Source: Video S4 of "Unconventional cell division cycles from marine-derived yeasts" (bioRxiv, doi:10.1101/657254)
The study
The authors cultured fungi from plankton tows, sediment, sponge and coral around Woods Hole, Massachusetts, identified them by DNA sequencing, and filmed isolates at single-cell level to see how they grow and divide compared with the standard model yeasts. Four black (melanized) yeasts were studied in detail.

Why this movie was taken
It is one of two movies of the yeast form of the black yeast Aureobasidium pullulans, and gives further examples of cells growing and dividing. No genetic change, drug or fluorescent marker is described for the filming: this is transmitted-light DIC, so grey shading shows cell outlines and texture, and nuclei are not labelled. Cells sit beneath a nutrient agar pad and were filmed with a 40x dry objective. Single panel. Frames are 5 min apart; the printed clock (hours:minutes) runs from 00:00 to 24:00. Scale bar 10 µm. The match to Video S4 rests on the file's label and order and the three starting cells; the frames do not name the species.

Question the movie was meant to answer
How do individual cells of this yeast grow and divide over time, and how alike are they in shape and in the way they produce new cells?

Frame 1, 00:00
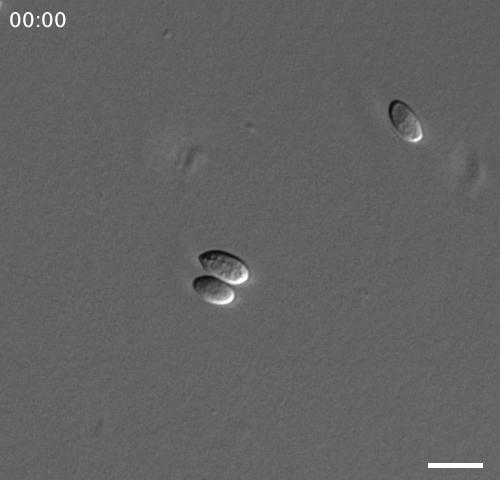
Aureobasidium pullulans is a polymorphic black fungus, and here it is in its yeast form: single walled cells that must take up nutrients from the agar, build turgor, and direct new membrane and wall to chosen sites on the surface to grow. In the model budding yeast, Cdc42 and polarized actin select one site per cycle, and one nucleus is then passed into the single bud. Older descriptions of Aureobasidium report that a cell can form several blastoconidia at once, so the one-bud rule may not hold. The movie tests this by following individual cells and their descendants, although nuclei are unlabelled and their number or division cannot be read from DIC.

At the start, three cells are in focus, all unbudded and without a visible septum. They are smooth ovals about 8–10 µm long and half as wide, so growth has already been polarized along one axis. Two lie side by side and are probably recent neighbours or siblings, but contact alone does not prove kinship. The larger of them tapers to a point at one end, possibly an old attachment or budding site, and its cytoplasm is grainier, probably with vacuoles or lipid droplets. The cells therefore already differ modestly in size and contents before any visible division.

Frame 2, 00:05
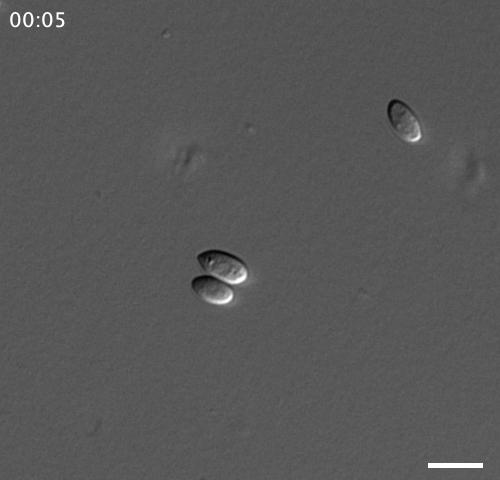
The three cells have not measurably grown or begun to bud; each keeps its unbroken oval outline. Five minutes is short compared with a yeast cell cycle, which typically takes an hour or more, so any wall expansion would probably be too small to see, and the cells may also still be adjusting to the fresh nutrient pad.

Their contents, however, are not fixed. In the larger paired cell, the granules scattered through the cytoplasm at the start now appear differently arranged, with one distinct refractile body near the pointed end and a smoother area in the middle. Organelles such as lipid droplets or small vacuoles are probably moving within a live cytoplasm, by diffusion or along the cytoskeleton, but a slight focus change could also bring different granules into view. The rearrangement therefore does not show that the pointed end has been chosen as a growth site.

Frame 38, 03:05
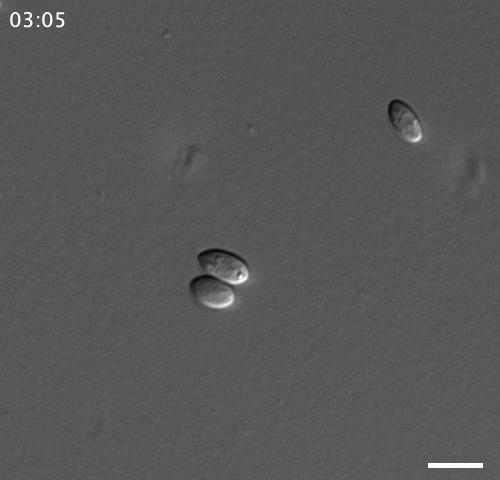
The cells are still in a lag phase: after three hours none has budded or formed a visible septum, so the delay is longer than the short adjustment suggested earlier. They are not all equally idle. The smaller paired cell has enlarged gradually, by well under 1 µm in length and a similar amount in width, becoming plumper without a local bulge. It is probably taking up nutrients and loosening and adding wall over much of its surface, with turgor driving expansion; water uptake alone could contribute. Its larger neighbour and the lone cell have barely changed size.

In budding yeast, small cells typically grow longer before committing to a bud, so the smaller cell may be catching up, but the movie does not show that a size threshold operates here. Granules keep shifting in the larger paired cell, and a prominent refractile body now lies near its rounded end, so its earlier appearance near the pointed end was no stable mark of polarity.

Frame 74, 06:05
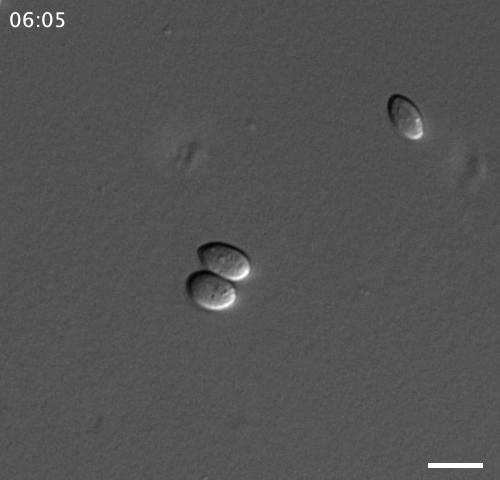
All three cells are now enlarging without budding, so the lag is a delay in division rather than in growth. The smaller paired cell grows fastest: over three hours it gains roughly 1 µm in length and somewhat less in width, and it is now as bulky as its neighbour. The neighbour and the lone cell widen more modestly, so they have joined the swelling later or more slowly. The expansion is gradual and keeps the ovals smooth, which suggests new wall is still being added broadly, with no visible focus of tip or bud growth. Fungal conidia often swell this way before polarizing; here it probably builds biomass before the first division, though part may be water uptake.

The smaller cell's formerly smooth cytoplasm has gained distinct granules, while its neighbour's coarse granules have become less obvious. Changing vacuoles or lipid stores are likely, but focus also affects which are visible. Nuclear divisions could already be under way, unseen in DIC.

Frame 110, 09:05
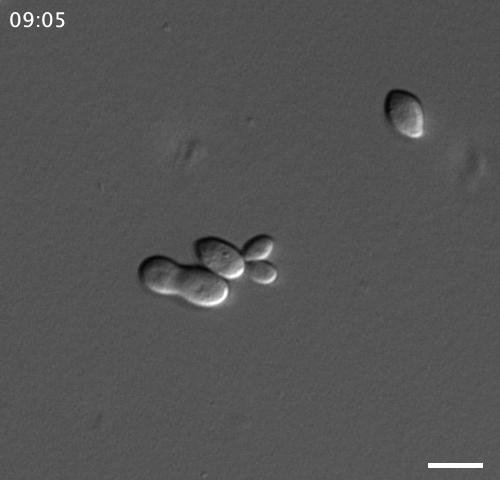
The paired cells have switched from general swelling to focused growth, in strikingly different ways. The tapered cell builds two buds side by side at its rounded end. Both are tiny knobs by 07:35 and grow together into ovals about 5–6 µm long on narrow necks, while the mother barely enlarges. In model budding yeast, competition between Cdc42 clusters normally leaves one bud site; here two sites coexist and probably share secretory supply evenly. This breaks the one-bud rule, though whether each bud has received a nucleus is invisible.

The neighbour keeps swelling until about 07:35, then sends out one broad lobe from the end away from those buds. Its tip later rounds up, making a dumbbell about 16 µm long with a wide waist. This could be a broad-necked bud or the start of a two-celled filament; no septum is clearly resolved.

The lone cell only widens, so swelling does not commit all cells to bud at the same time.

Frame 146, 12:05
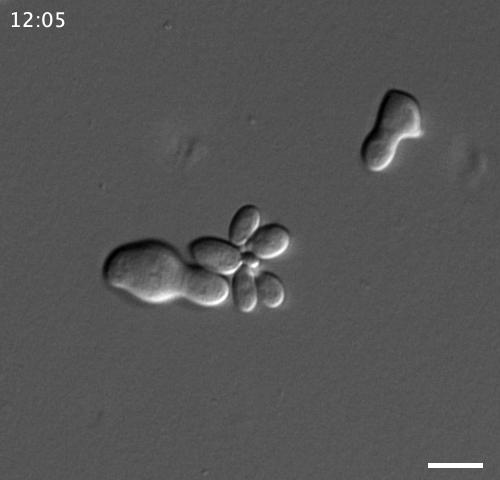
The tapered cell is now working as a repeat bud producer, while the other two founders build broad lobes. A new knob shows at its pole by 09:45 and two are clear by 10:00–10:05, at the site that made the first pair, pushing those daughters outward; by about 11:00 they are ovals about 5 µm long. By 12:05 four daughters surround the pole and tiny knobs are emerging there again, so rounds start roughly every 2–2.5 h. The mother does not enlarge, so nearly all visible growth goes into buds. Polarity machinery probably returns to a marked pole; the displacement suggests the first daughters have separated.

In the dumbbell, the new lobe swells to about 14 by 11 µm, outgrowing the original half, with no bud and only a faint band at the waist by 12:05, too weak to call a septum. Such broad swelling weakens my earlier filament idea; several unseen nuclei could be accumulating. The lone cell becomes angular, then extends a lobe beside its pointed tip from about 10:35 that rounds into a smaller dumbbell, repeating this route about three hours later.

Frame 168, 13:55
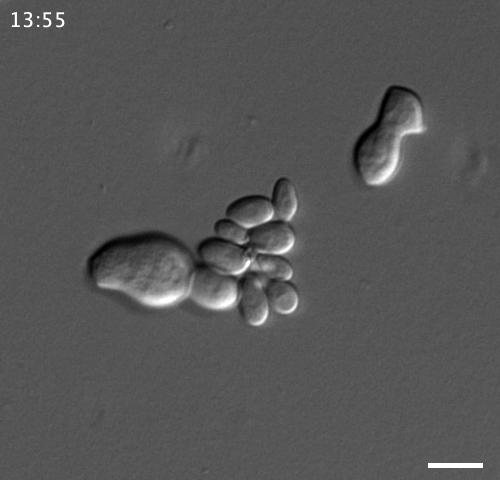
The colony now has a second generation of bud producers, and the dumbbell has probably partitioned itself. A bud appears on the outward side of one first-pair daughter of the tapered cell at 12:10–12:15 and grows to about 8 µm by 13:55; it is first visible above that cell, although the neighbouring second-round daughter soon swings against it, so the parent is probable rather than certain. If so, this daughter took nearly five hours from its own emergence to bud, much slower than its mother's rounds. It makes a single visible bud, so bud number differs even within this family. The mother's third round also gives two buds: one pushes out between the daughters, and the other leaves the same pole as a blurred stalk that becomes an oval beside the upper daughters. A fresh knob shows at the pole by 13:55.

In the dumbbell, a thin line crosses the waist by about 12:15 and sharpens into a curved wall by 13:20, probably a septum closing off the two halves. The large lobe keeps expanding, to about 18 by 13 µm, and its contents become mottled; vacuoles or several nuclei could both contribute. The lone cell's lobe swells past its original half, following the same route, without a clear septum yet.

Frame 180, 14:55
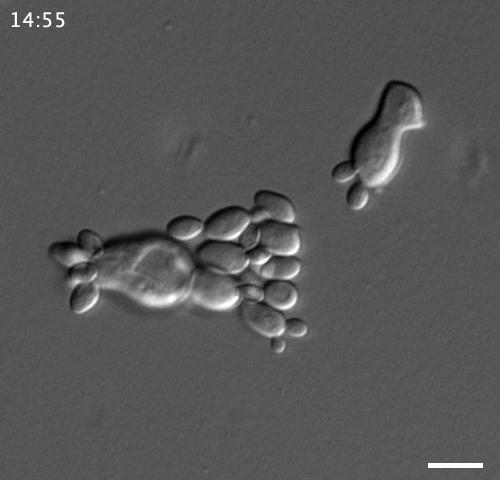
Both broad-lobed founders have switched from swelling to multiple budding, so their lobes were a growth stage before bud production. At the far end of the giant lobe, the first knobs emerge around 14:05. A third and fourth follow by 14:35, and the buds reach roughly 5–7 µm by 14:55, with a possible fifth hidden behind one of them, while the lobe itself barely enlarges. Several polarity sites therefore coexist in one pole, drawing on a shared store of cytoplasm. Four or more buds would fit a multinucleate lobe, but nuclei remain unseen. Rounded compartments inside appear to merge or enlarge into one about 10 µm across, probably a vacuole, which supports that reading of the earlier mottling and could free cytoplasm for the buds.

The lobe's original half also buds, from its own free pole, with a knob visible from about 14:15 that is an oval by 14:55. Both sides of the septum therefore started within about 10 minutes of each other; they may have entered the cycle together before the wall closed, though shared nutrients or timing by chance are also possible.

The lone founder repeats the lobe route about 20 minutes later, with two clear buds and a third tiny knob by 14:55. A lower daughter also forms two unequal buds, so small cells vary in bud number too. The tapered mother continues the round begun at its old pole about an hour ago, keeping its roughly two-hour rhythm.

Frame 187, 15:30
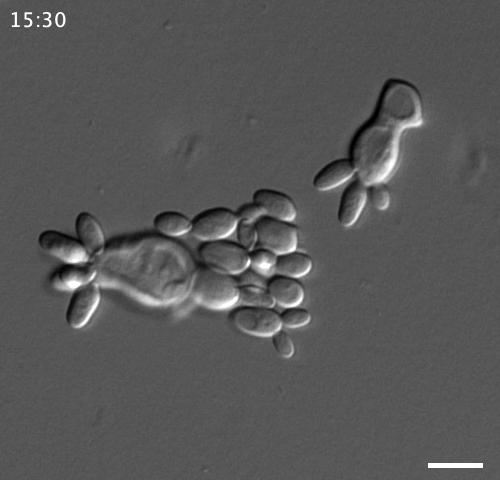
Both lobed founders are now moving material into their buds, with almost no growth of the mother cells. The giant lobe carries at least five crowded buds, one largely behind another; the best exposed lengthen together to about 8–10 µm on narrow necks, gaining more length than width, so wall addition is probably still biased toward their tips. Inside the lobe, the round compartment gives way to irregular, shifting ones that spread toward the budding pole. Vacuole remodelling probably displaces cytoplasm into the buds, and in other work on this species pieces of the mother's vacuole are pulled into buds (PMC13131616); nuclear transfer remains invisible. The bud from the original half lengthens to about 6–7 µm beside the lower daughter. A blurred projection also grows beside the septum from about 15:00, probably a bud out of the focal plane.

The lone founder's third knob reaches about 4 µm while its older siblings approach 8 µm. Initiation is therefore staggered within one pole. Late in the interval, a round compartment, probably a vacuole, clears in its original half, and a curved boundary appears at the waist, either a septum or a vacuole edge.

The tapered mother's latest buds wedge older daughters apart, while the lower daughter's two buds become more equal.

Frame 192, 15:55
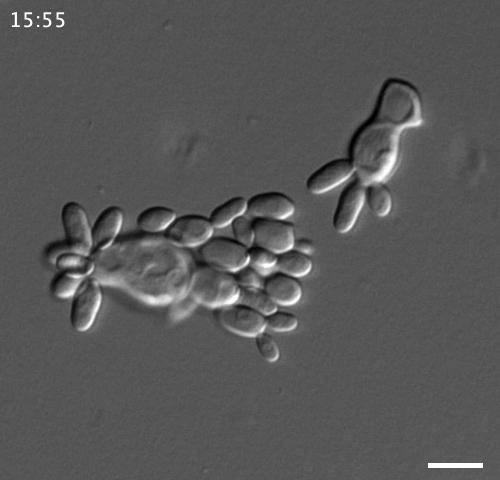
The giant lobe proves to bear at least six buds. Between 15:35 and 15:40 its crowded buds abruptly fan apart around the pole, exposing one that crosses in front and another partly out of focus. These are far too large to have grown in five minutes, so they were probably stacked behind or among their siblings. Jammed buds have probably slipped past one another as growth pressure was released, perhaps helped by weakened necks, but separation is not resolved. The upper daughters of the tapered mother shift in the same step, which fits mechanical relaxation spreading through the packed colony.

Growth itself remains slow: the lone founder's third bud lengthens to nearly 6 µm, while its older siblings reach about 9 µm. The giant lobe's compartments keep remodelling, and its original half turns from smooth to mottled by 15:55, probably as vacuoles change there too. One first-pair daughter of the tapered mother starts another bud at its free end from 15:40.

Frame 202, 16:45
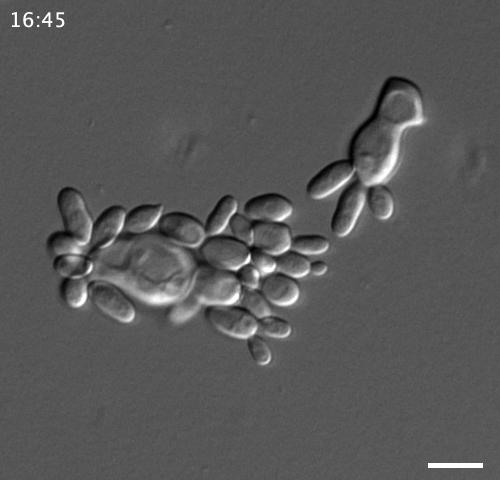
The giant lobe's buds are now finishing growth and beginning to come loose, while budding shifts to the smaller daughters. Its largest buds, about 9–10 µm long, have lengthened only slightly in 50 min. Between 16:35 and 16:45 one swings from the pole to lie along the lobe's flank, and its neighbours shift too. A pivot this large suggests its neck has separated or become very weak; wall digestion at a septum, followed by release of packing pressure, is a likely cause.

The outer daughters of the tapered cell, by contrast, are budding at their free ends: one bud grows from about 3 to nearly 7 µm, and another emerges by about 16:25, reaching about 3 µm.

The giant lobe's irregular compartments open into one about 10 µm across by 16:30–16:35, then fold again, so vacuole remodelling is not one-way. The lone founder's buds have nearly stalled. Its waist boundary varies in clarity, lying just where a compartment in each half meets the other, which makes a vacuole edge plausible without excluding a septum.

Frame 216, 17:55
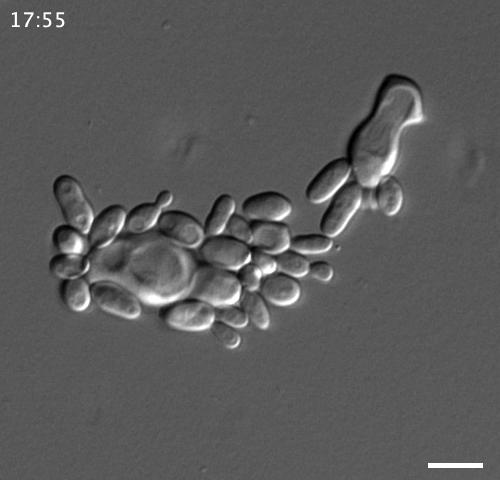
The lone founder appears to be starting a second round of budding from its old pole. Its third bud shifts outward as it reaches about 7 µm, and by 17:55 small, blurred projections fill the gap beside its siblings, probably new buds at different depths. Pole reuse is therefore probably not unique to the tapered mother. Inside, the curved boundary at the waist is still sharp at 17:05–17:10 and gone by 17:15, when the compartments on either side become one long compartment running through it. Two vacuoles have probably fused there; such continuity argues against a complete septum, and the enlarged vacuole could displace cytoplasm toward the budding pole.

In the packed colony, the daughter made by the giant dumbbell's original half lengthens and seems to press on the lower daughter's bud. Between 17:45 and 17:55 that lower daughter slides about 7–8 µm with both buds, probably because packing stress releases; moving as a trio suggests they remain attached.

A pointed cell on the giant lobe's flank starts budding from its tip by about 17:05. The lobe's own buds barely grow, and its compartment rounds up again.

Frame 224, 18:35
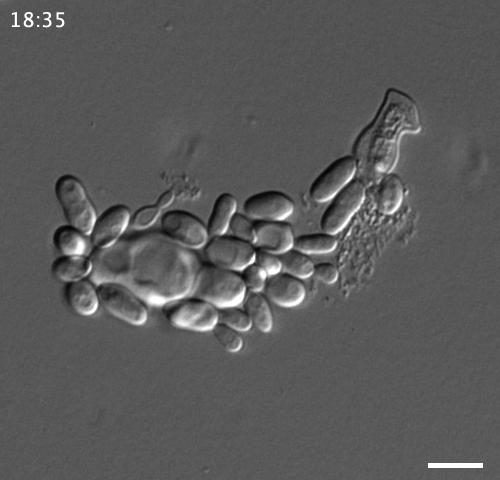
Two budding cells burst, and both seem to fail where new wall was being built. The lone founder's second-round buds lengthen until 18:10, supporting the reuse of its pole. By 18:15 its cytoplasm has sprayed out beyond them, and its wall has recoiled from about 21 to about 18 µm long, showing how strongly turgor had stretched it. Growing bud tips have thin, freshly loosened wall, so turgor probably broke one there; why then is unknown, and light or osmotic stress could contribute. The spilled contents turn coarsely granular over 20 minutes, probably as membranes and proteins aggregate.

The rupture also tests connections. Both halves of the founder empty, arguing against a sealed septum at its waist, while its three older daughters stay plump and were therefore probably already sealed off.

Between 18:30 and 18:35 the pointed cell on the giant lobe's flank bursts, apparently through its bud tip. Mother and bud empty together, so they still shared cytoplasm. The rest of the colony remains intact.

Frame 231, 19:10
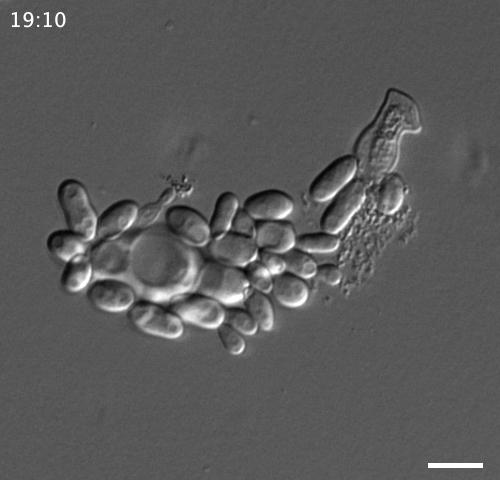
The giant lobe is storing much of its volume in vacuoles while its finished daughters come free. Its folded central compartment smooths into a nearly perfect sphere about 11 µm across by 18:50, and a second, 5–6 µm across, becomes clearer toward the budding pole. Vacuole fusion or swelling could do this, and rounding suggests the membrane is under tension. Several daughters also show clear round compartments, so reduced growth or a shared stress is possible, though focus affects how distinct they look.

Between 18:50 and 19:00 two of the lobe's lower daughters slide about 5–6 µm along its flank, and one turns sideways, leaving the pole. Moving this far supports cell separation followed by release of packing stress.

Growth is scarcely measurable, even in small buds that had been lengthening. Both burst cells remain empty, and the pointed cell's spill clumps. The dead founder's daughters stay plump, strengthening the case that they were sealed off, but they have not visibly budded.

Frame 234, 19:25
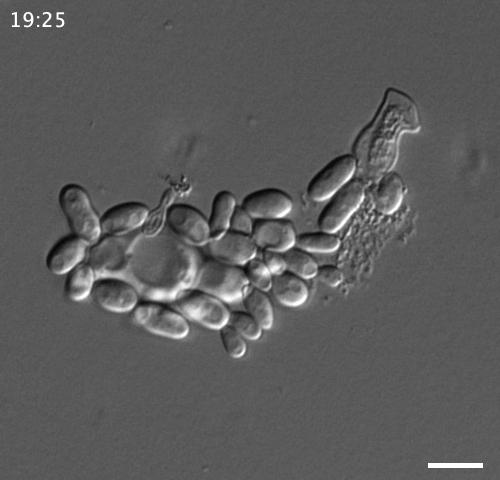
The colony is relaxing mechanically rather than growing, and the dead pointed cell is giving way under its living neighbours. Turgor normally keeps a walled cell stiff, but this emptied mother and bud can now be bent and squeezed. The plump daughter beside it swings flatter along the giant lobe's flank, its near end advancing about 2 µm by 19:25 with no clear gain in length, as the ghost turns more upright and its wall looks narrower and pinched. Contact pressure probably drives this, although part of the ghost's sharper outline could come from moving into focus.

At the giant lobe's budding pole, one daughter changes from a foreshortened shape to an oval about 8–9 µm long by 19:15. This is too abrupt for growth, so it has probably tipped flat as its attachment loosened. Lower daughters shift by about 1 µm.

The lobe's two large compartments persist, supporting stable vacuoles over these minutes. No new bud is clear, and the dead founder's daughters still hold their shape without budding.

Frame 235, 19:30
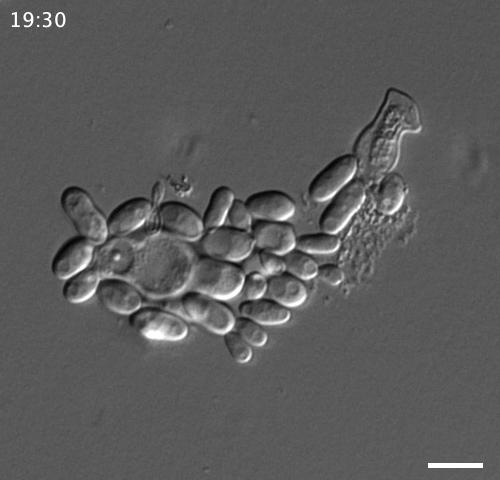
The giant lobe has probably lost turgor, most likely through a leak or rupture. In five minutes its cytoplasm turns from a bright rim around a smooth vacuole to dull and grainy, as the burst cells' contents did, and the lobe shortens by about 1–2 µm. A refractile body appears in the smaller compartment, and the vacuole edges blur, so the stability I inferred earlier was short-lived. Surrounding daughters move inward by about 1 µm, as expected if a pressurized support has slackened, and two of them flatten and fold the dead ghost between them. A bright blur by one lower daughter could be escaped contents, but no clear spray or breach is visible and focus may contribute.

The lobe's original half stays plump and sharply bounded, supporting a sealed septum at that waist, unlike in the lone founder. The daughters also stay plump, so they were probably sealed off. Near the original half, one small cell swings from upright to nearly flat, consistent with packing stress redistributing.

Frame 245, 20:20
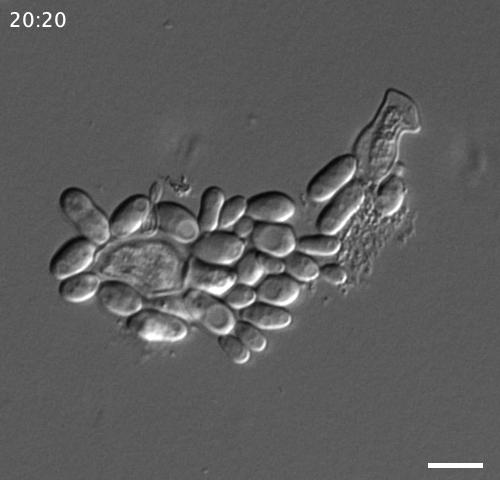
The giant lobe is now dead, and its original half follows about 30 minutes after the lobe first slackened. In the lobe, dense spheres sit inside both vacuoles by 19:35, the larger about 3 µm across by 19:40, probably condensed polyphosphate, protein or lipid. The smaller vacuole is gone by 19:45, leaving two spheres together in the large one. By 19:55 that vacuole has broken down too, and coarse granular contents fill an angular wall. The vacuoles therefore outlasted the first signs of damage, and collapse took roughly 25 minutes, unlike the explosive bursts. Specks that stay beneath the nearest lower daughter from 19:35 support a leak of contents rather than a focus change.

The original half already holds a bright rounded body by 19:35, five minutes after the lobe, so it was disturbed early, yet it keeps its shape until 19:55. By 20:00 it has shrunk by about 1 µm each way and turned granular. Meanwhile the wall at the waist stands out as a straight double line. The delay and that line fit a septum that blocked immediate draining. Neighbours shift into the freed space.

Most daughters stay plump. One of the dead founder's daughters gains a knob of about 2 µm from 19:55, possibly its first bud, though debris is not excluded.

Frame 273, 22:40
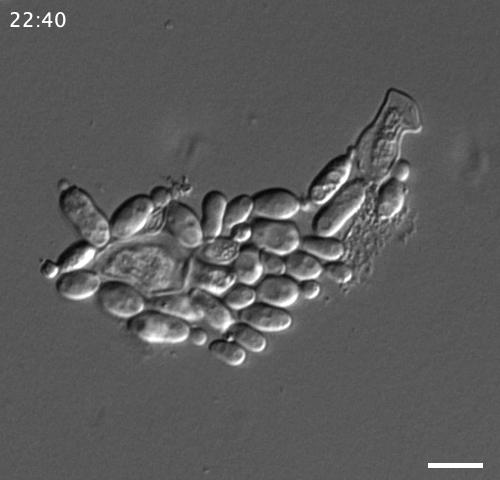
The last founder has died: the tapered mother, the colony's steady bud producer, collapses beside the giant lobe while making another bud from its old pole. It is plump at 20:45, holds a dense sphere inside a sharp-edged vacuole at 20:50–20:55, and by 21:00 has shrunk from about 9 by 6 to 7 by 4.5 µm and turned granular. This is the giant lobe's sequence in about 15 minutes. Its small bud becomes sharply refractile at the same step, suggesting they still shared cytoplasm.

Budding has resumed among survivors, but again it is often followed by collapse. New buds appear at free ends from about 20:45 and several reach 3–4 µm. The dead lone founder's daughter enlarges its doubtful knob to about 3.5 µm, so that was a real bud, showing the daughter outlived its mother. The outermost lobe daughter grows a bud to about 3 µm by 21:30. By 21:55 it has become narrow while its bud turns irregular with a speck beyond it, probably a leak at the weak growing tip.

A lower daughter shows the vacuole-and-sphere stage at 22:30–22:35 and has collapsed by 22:40, yet its two older buds stay plump, so they were probably sealed off. In the same five minutes one of the lone founder's daughters collapses. Stress from light or the pad could contribute.

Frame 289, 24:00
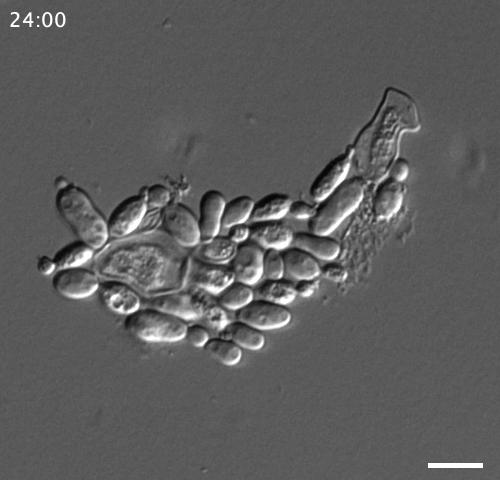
Cell death now outpaces budding, and most cells fail through the same visible sequence at different speeds. A lower-right cell, probably a first-pair daughter of the tapered mother, is plump at 22:50, shrunken with bright bodies in its vacuole at 22:55, and granular by 23:00; its attached bud turns irregular with it, suggesting shared cytoplasm. The other first-pair daughter, in the middle of the colony, is slower: its vacuole sharpens by 22:55, holds a dense sphere from 23:00, and is lost in shrunken, granular contents by 23:30. Its upper neighbour first extends a bud from under 2 to about 3–4 µm, then shows internal spheres at 23:20 and shrinks by 23:30; the bud stays smooth, so it may have been sealed off. The lower daughter that had already collapsed breaks down further into coarse contents.

Dense spheres in a vacuole therefore mark dying cells of very different size, and tip rupture alone does not explain every death. Two more cells are collapsing by 24:00, while others remain plump. Spreading failure is consistent with cumulative light or pad stress, though the cause is untested.

Before this decline, cells of one yeast culture made anywhere from one to at least six buds, with or without a broad lobe first.

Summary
Yeast-form *Aureobasidium pullulans* grows by using turgor to expand its wall, either broadly or at focused bud sites. Three unbudded founders grew little at first, then swelled. The tapered founder made paired buds by 07:35 and reused the same pole roughly every 2–2.5 h while barely enlarging itself. The other two swelled smoothly, then extended broad lobes from about 07:40 and 10:35, which expanded and budded several times from their far ends from about 14:05 and 14:25. A septum probably crossed the larger one's waist from about 12:15, and its original half budded too, from about 14:15. Daughters began budding by 12:15, and crowded cells slipped past one another as attachments weakened. From 18:15 growth gave way to failure. The lone founder burst, apparently at a growing bud, and a smaller cell followed by 18:35. The giant lobe lost turgor at 19:30, its original half collapsed by 20:00, and the tapered founder by 21:00, so no founder survived. Some daughters outlived their mothers and budded, but by 24:00 collapse outpaced budding. Cumulative light or pad stress is plausible but untested; a different black yeast filmed at the same interval in the same study kept budding beyond 24 h.

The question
These cells divide by budding, but they are not alike: they vary in size, shape, timing and bud number. Small ovals make one bud or two at once; the tapered founder buds repeatedly from one pole (12:05), while the lobed founders bear three and at least six buds (15:55). The one-bud rule of model yeasts therefore does not hold here. The two lobed founders follow the same route about three hours apart at the lobe stage but start budding only about 20 minutes apart, so variation falls into recognizable patterns. The movie answers clearly for visible growth and budding, but only partly for division: nuclei are unlabelled, septa are rarely resolved, only three founders are followed, and late death limits later generations.

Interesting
1. Bud number seems to follow mother size: the giant lobe made at least six, the smaller lobe three in its first round, and small cells one or two. In later work, larger cells of this species contain more nuclei and tend to make more buds, and the sibling buds together add up to about 45% of the mother's volume (PMC12247967). Whether a lobe obeys that budget is open. Moderately sure of the trend, unsure of cause; label nuclei and active Cdc42, and measure lobe and bud volumes.

2. Septation at the waist may differ between lobed founders. The lone founder's vacuoles joined through its waist at 17:15 and its halves emptied together by 18:15, whereas the giant's two halves budded separately and its original half outlasted the lobe by about 30 minutes. A septum may limit damage. Fairly sure of the timing, less of the septum; stain chitin and cut one compartment with a laser.

3. Death takes two forms: sudden bursting, and collapse in which dense spheres appear inside vacuoles (from 19:30), lasting from about 10 minutes in small cells to 25 in the giant lobe. The second may begin with vacuolar or membrane failure. Sure of the sequences, unsure of cause; vary light dose and osmolarity, with vacuole and membrane-integrity dyes.

